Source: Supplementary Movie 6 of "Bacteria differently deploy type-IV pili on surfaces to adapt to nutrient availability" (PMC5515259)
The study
The authors film Pseudomonas aeruginosa bacteria on surfaces in flow cells, track the two poles of each cell, and sort single-cell surface motion driven by type-IV pili into types under different nutrient conditions.

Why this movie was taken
It is a comparison strain. The cell is a double mutant, ΔfliCΔpilA, lacking motility appendages (flagella and type-IV pili), on glass. Top left: brightfield view of one cell; nothing is fluorescently labelled. Yellow is the tracking overlay, which in the paper's figures marks the trajectory of the leading pole. Top right: velocity of the leading pole along the cell's long axis (V∥,lead). Bottom left: its velocity perpendicular to that axis (V⊥,lead). Both plots run from -0.2 to 0.2 µm/s and 0 to 1500 s, with a red dashed line at zero; the measured trace is blue. The 300 frames appear to cover the 1500 s, about 5 s apart. No scale bar is shown, and the medium for this clip is not stated.

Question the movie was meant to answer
How does the tracked pole of a cell without these appendages behave over time, along and across the cell axis?

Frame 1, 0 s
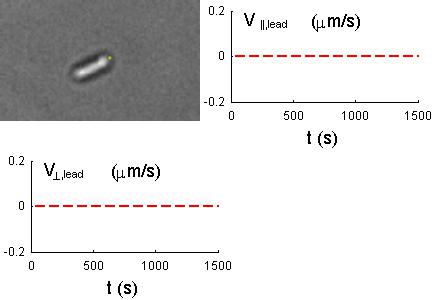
This is a single Pseudomonas aeruginosa cell resting on glass without its two main means of moving. A wild-type cell swims with a polar flagellum built from FliC. On surfaces it twitches with type-IV pili: PilA subunits polymerise into fibres at the poles, the tips attach, and retraction motors (PilT and PilU, known from other work) depolymerise the fibres and drag the body forward. Pulling mostly along the axis makes a cell crawl, while release or uneven tension among pili can swing a pole sideways. Without FliC and PilA neither filament can form, so the cell can only be moved by thermal jostling against its attachments, by drag from any flow, and very slowly by its own growth. Probably outer-membrane adhesins, surface polymers or exopolysaccharide hold it to the glass. The movie therefore sets the baseline above which pilus-driven motion must stand out.

At the start the cell lies lengthwise in the focal plane, with both poles in view, as expected for a rod settled along its side. It has no neighbours in view to push it. One pole carries the tracking mark, but "leading" is only a label here, since no velocity has yet been plotted and one frame cannot show how firmly the cell is anchored.

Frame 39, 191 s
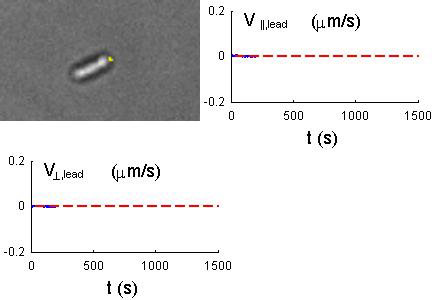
The cell stays held to the glass, and nothing drags its tracked pole either along or across the body. Over about three minutes the rod keeps its place and orientation. Both velocity components remain within a few nanometres per second of zero, and the pole's path is a small cluster much narrower than the cell. Pilus retraction, known from other work to pull at roughly 0.1 to 1 µm/s, would have moved the pole visibly between samples.

The lack of sideways swinging also says something about adhesion. A micron-scale rod tethered at a single flexible point should pivot by Brownian motion within seconds, so this cell is probably bound along its flank or at several points. The tiny deviations could be slight jostling within those bonds or error in locating the pole; the trace cannot separate them. No elongation is evident, but in so short a time growth would add little length, so this does not show that the cell is dormant.

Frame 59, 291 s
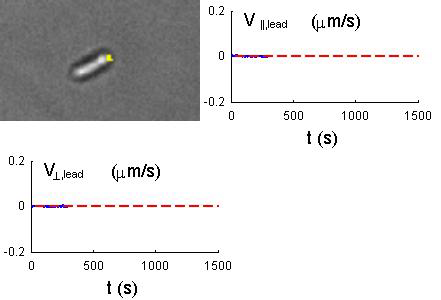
The cell stays bound to the glass, but its attachment gives slightly: at about 220 s the rod turns by about 1° within one 5 s sample, and by about 1.5 to 2° by 250 s, without turning back. The whole cell also shifts slowly sideways in this interval, by roughly 0.1 µm. By 271 s the tracked pole's path is slightly broader on the side toward which the cell moves, though still a small patch. The perpendicular velocity rises by only a few nanometres per second at about 255 s and does not mark the turn itself.

A retracting fibre would be expected to carry the body forward or swing a pole much farther. The sudden, lasting turn is probably one weak bond letting go while others hold. The slow sideways shift moves both poles the same way, so it could be drift of the sample rather than movement over the glass; nothing fixed to the glass is in view to decide. A turn that stops after a degree or two still fits attachment along the flank or at several points, since a cell on one pivot would keep swinging.

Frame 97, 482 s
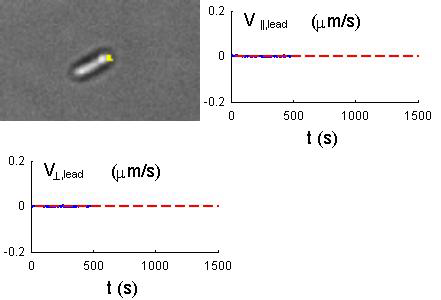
The cell stays attached, with its tracked pole confined and no pull along its axis. The small turn made near 220 s persists and the rod now lies about 2° from its starting angle. Both velocities remain within a few nanometres per second of zero. The parallel trace has a slight upward tick at about 420 to 430 s, but it is no larger than the earlier scatter.

The pole's path has not visibly widened since 291 s. The slow sideways shift of the whole cell comes to rest by about 450 s, roughly 0.25 µm from where it began, at about 1 nm/s, too slow to stand out on these plots. Because both poles move together, sample drift is the likelier cause, though slow yielding of the adhesive contacts cannot be excluded.

Growth is beginning to show: the rod is about 4% longer than at the start, close to the limit of the image. A 2 to 3 µm rod doubling hourly (an assumed rate) would lengthen by only about 0.5 nm/s, also invisible in the velocity traces.

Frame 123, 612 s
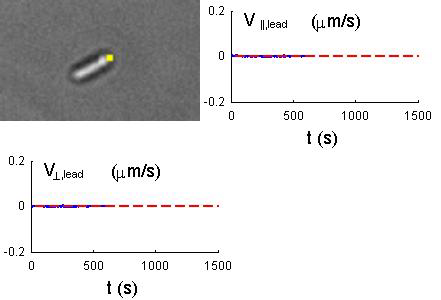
The cell remains bound to the glass, and its tracked pole stays within the small area already visited. Around 566 s the pole's path fills in a missing corner of that patch without visibly extending its outer limits, and both velocities stay within a few nanometres per second of zero. Meanwhile the whole cell has begun to move back sideways, recovering most of its earlier shift, roughly 0.2 µm by 612 s. Both poles make the same return at about 1 nm/s, so a reversing drift of the sample is more likely than travel by the cell.

From about 500 to 550 s both traces are almost indistinguishable from zero although this return is under way. The lull therefore reflects motion too slow for the plot rather than a stiller cell, and says nothing about attachment strengthening with time.

The rod is now about 6% longer than at the start, with its width unchanged, which suggests slow growth. Ten minutes without net crawling fits a cell with no working surface motor.

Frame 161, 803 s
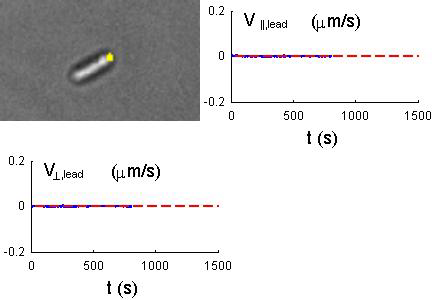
The cell's attachments still hold it in place, allowing its tracked pole only a tiny excursion. By 617 s the pole's path has gained a small bump just beyond its former edge, then does not visibly widen further through 803 s. The body makes no matching jump, so this could be brief play within adhesive contacts or a localisation error.

Weak scatter returns across the axis from about 740 to 800 s, within a few nanometres per second of zero. It begins as the whole cell stops its slow sideways return and reverses again, so the scatter probably records that common movement, most likely sample drift, rather than bonds loosening.

The cell is elongating: the rod is now about 8% longer than at the start, while its width and contrast hold steady, so a focus change is a poor explanation. Hourly doubling (again assumed) would have added about 17%, so growth is real but slower than that. The rod has also turned about 3° since the start, mostly before 612 s.

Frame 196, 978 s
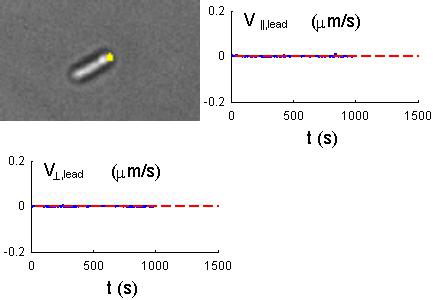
The cell stays pinned to the glass, and the trace shows one brief spike of the tracked pole along its axis. Near 837 s the parallel velocity rises to roughly 10 nm/s, the largest axial deviation so far, then falls straight back to the baseline. Over one 5 s sample that is only about 50 nm, around 2% of a 2 to 3 µm cell. The perpendicular trace shows no matching jump, the pole's path does not visibly widen, and neither the body's position nor its length steps at that moment.

Pilus retraction would typically be at least ten times faster (about 0.18 µm/s in wild-type *P. aeruginosa*, PMC11868832) and would often leave the body displaced. With no step in the body, a localisation error at the pole is the most likely source, although slight give in the contacts there is possible.

The rod keeps lengthening and is now about 10% longer than at the start. Hourly doubling would have added about 20%, so the cell is growing at roughly half that pace rather than arrested.

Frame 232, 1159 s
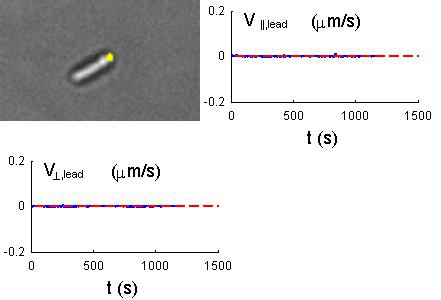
The cell keeps growing in place. Its attachments still hold the body and the tracked pole's path has not widened, while the rod reaches about 12% longer than at the start. Hourly doubling would have added about 25%, so a doubling time near two hours fits better than arrest. Over the whole movie the end opposite the tracked pole has moved outward more clearly, and the rod's axis has now turned about 4°.

Both velocities stay within a few nanometres per second of zero. The axial blip near 837 s has not recurred. Type-IV pili work in repeated rounds of extension, attachment and retraction, so a working pilus system would probably have produced further pulls by now.

The perpendicular trace is nearly flat after about 1050 s, yet the whole cell is again sliding sideways by about 1 nm/s or less, both poles together, as before. Such slow common movement is probably sample drift, and the flat trace is not evidence that the bonds are tightening.

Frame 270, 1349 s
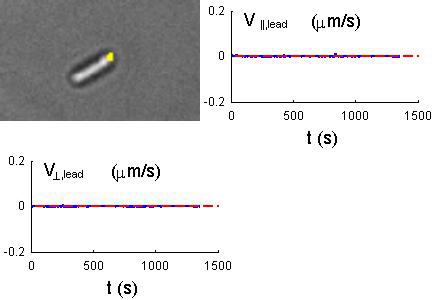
The cell continues to elongate while held to the glass, and its tracked pole has made one more tiny excursion. The pole's path is unchanged through 1319 s, then by 1344 s gains a small corner on its outer, forward side. The rod is by now about 15% longer than at the start, so growth pushing this pole outward probably contributes to the new corner, together with jitter or a small localisation error. Hourly doubling would have added nearly 30%, so the cell is growing at about half that pace.

Across the axis, the velocity stays almost flat until about 1300 s, when scatter of a few nanometres per second returns. The return coincides with another reversal of the slow sideways movement shared by both poles, at about 1280 s. The flat and scattered spells therefore probably follow the direction of that common drift, not changes in the bonds.

The axis remains turned by between 4 and 5° from its starting angle. Growth against uneven contacts could swing a rod slowly like this, but that is a guess. No pilus-like pull is evident.

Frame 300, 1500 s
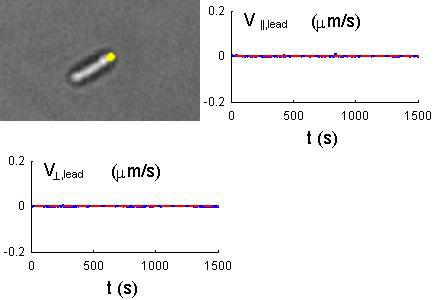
The cell ends the 25 minutes attached in nearly the same place, but longer and slightly turned. It has lengthened by about 15 to 20% at constant width, and its axis lies between 4 and 5° from where it started. At about 1359 s the tracked pole's path extends a little further outward beside the new forward corner, and it gains almost nothing more by 1500 s. This is in the direction expected of a growing pole, though the step is near the limit of localisation. Sideways scatter persists from about 1300 s to the end, but both velocities stay within a few nanometres per second of zero.

Hourly doubling would have lengthened the rod by about a third, so this cell is doubling in very roughly two hours if growth is exponential. It is therefore probably alive and metabolically active, and its stillness is not that of a dead cell.

Without FliC and PilA, this cell shows no sustained crawling and no repeated pivoting. The result fits loss of pilus traction, but one cell lacking both appendages cannot separate that from unusually firm adhesion or assign the effect to either deletion.

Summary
Without FliC and PilA, this *Pseudomonas aeruginosa* cell can build neither a flagellum nor type-IV pili, so it has no retracting fibre to drag it. Other adhesins, exopolysaccharide or surface polymers probably hold it to the glass, either along its flank or at several points, because it does not swing freely about one end.

From 0 to 1500 s the tracked pole stays within a small patch and both velocities remain within a few nanometres per second of zero, apart from an axial blip of about 10 nm/s near 837 s that leaves no displacement. Three slower changes lie beneath these plots. The rod lengthens by about 15–20% at constant width, so the cell is growing, with a doubling time of very roughly two hours. Its axis turns by between 4 and 5°, including about 1° within one sample at about 220 s. The whole cell also moves sideways and back by roughly 0.2–0.3 µm, at about 1 nm/s, with both poles together; this is probably sample drift.

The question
For this cell, the movie answers clearly: the tracked pole shows no sustained motion along or across the axis. By 1500 s both complete traces lie almost on zero, and the pole ends only slightly outward of its start, as expected from growth. By comparison, the pole of the stalling cell in the paper's Movie 4, attached at both ends, shows repeated sideways spikes, the largest about 0.14 µm/s, and axial ones up to about 0.06 µm/s. Even that nearly stationary type moves far more abruptly than this mutant.

As a test of why, the answer is partial. The stillness fits loss of pilus traction, and elongation argues against a dead cell. But there is one cell, no single mutant, and unstated medium. Unusually firm adhesion is not excluded, and samples 5 s apart would miss faster jitter.

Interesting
First, the cell grows while staying put, and the stalling cell in Movie 4 lengthens by a similar fraction in about 21 minutes. Growth and pilus-driven motion are thus separable here. I am confident of the lengthening but less so of the rate, because the outline blurs the true ends and the tracking mark covers one pole. Following the cell until division would test it.

Second, the cell stays attached without flagella or pili, so other adhesion must suffice, yet it turns by a degree within seconds near 220 s. One bond may have given way under growth or flow; this is a guess, as are the molecules. Deleting exopolysaccharide or adhesin genes in this background, then raising the flow until cells detach or pivot, would test them.

Third, the sideways scatter comes in spells, quiet near 500–700 s and about 1050–1300 s. These spells match the direction of the slow common movement: the trace dips just below zero when the cell moves one way and looks flat when it returns. Loosening and re-forming bonds are therefore not needed to explain them. My confidence is moderate, and beads fixed to the same glass would show whether the movement is drift.

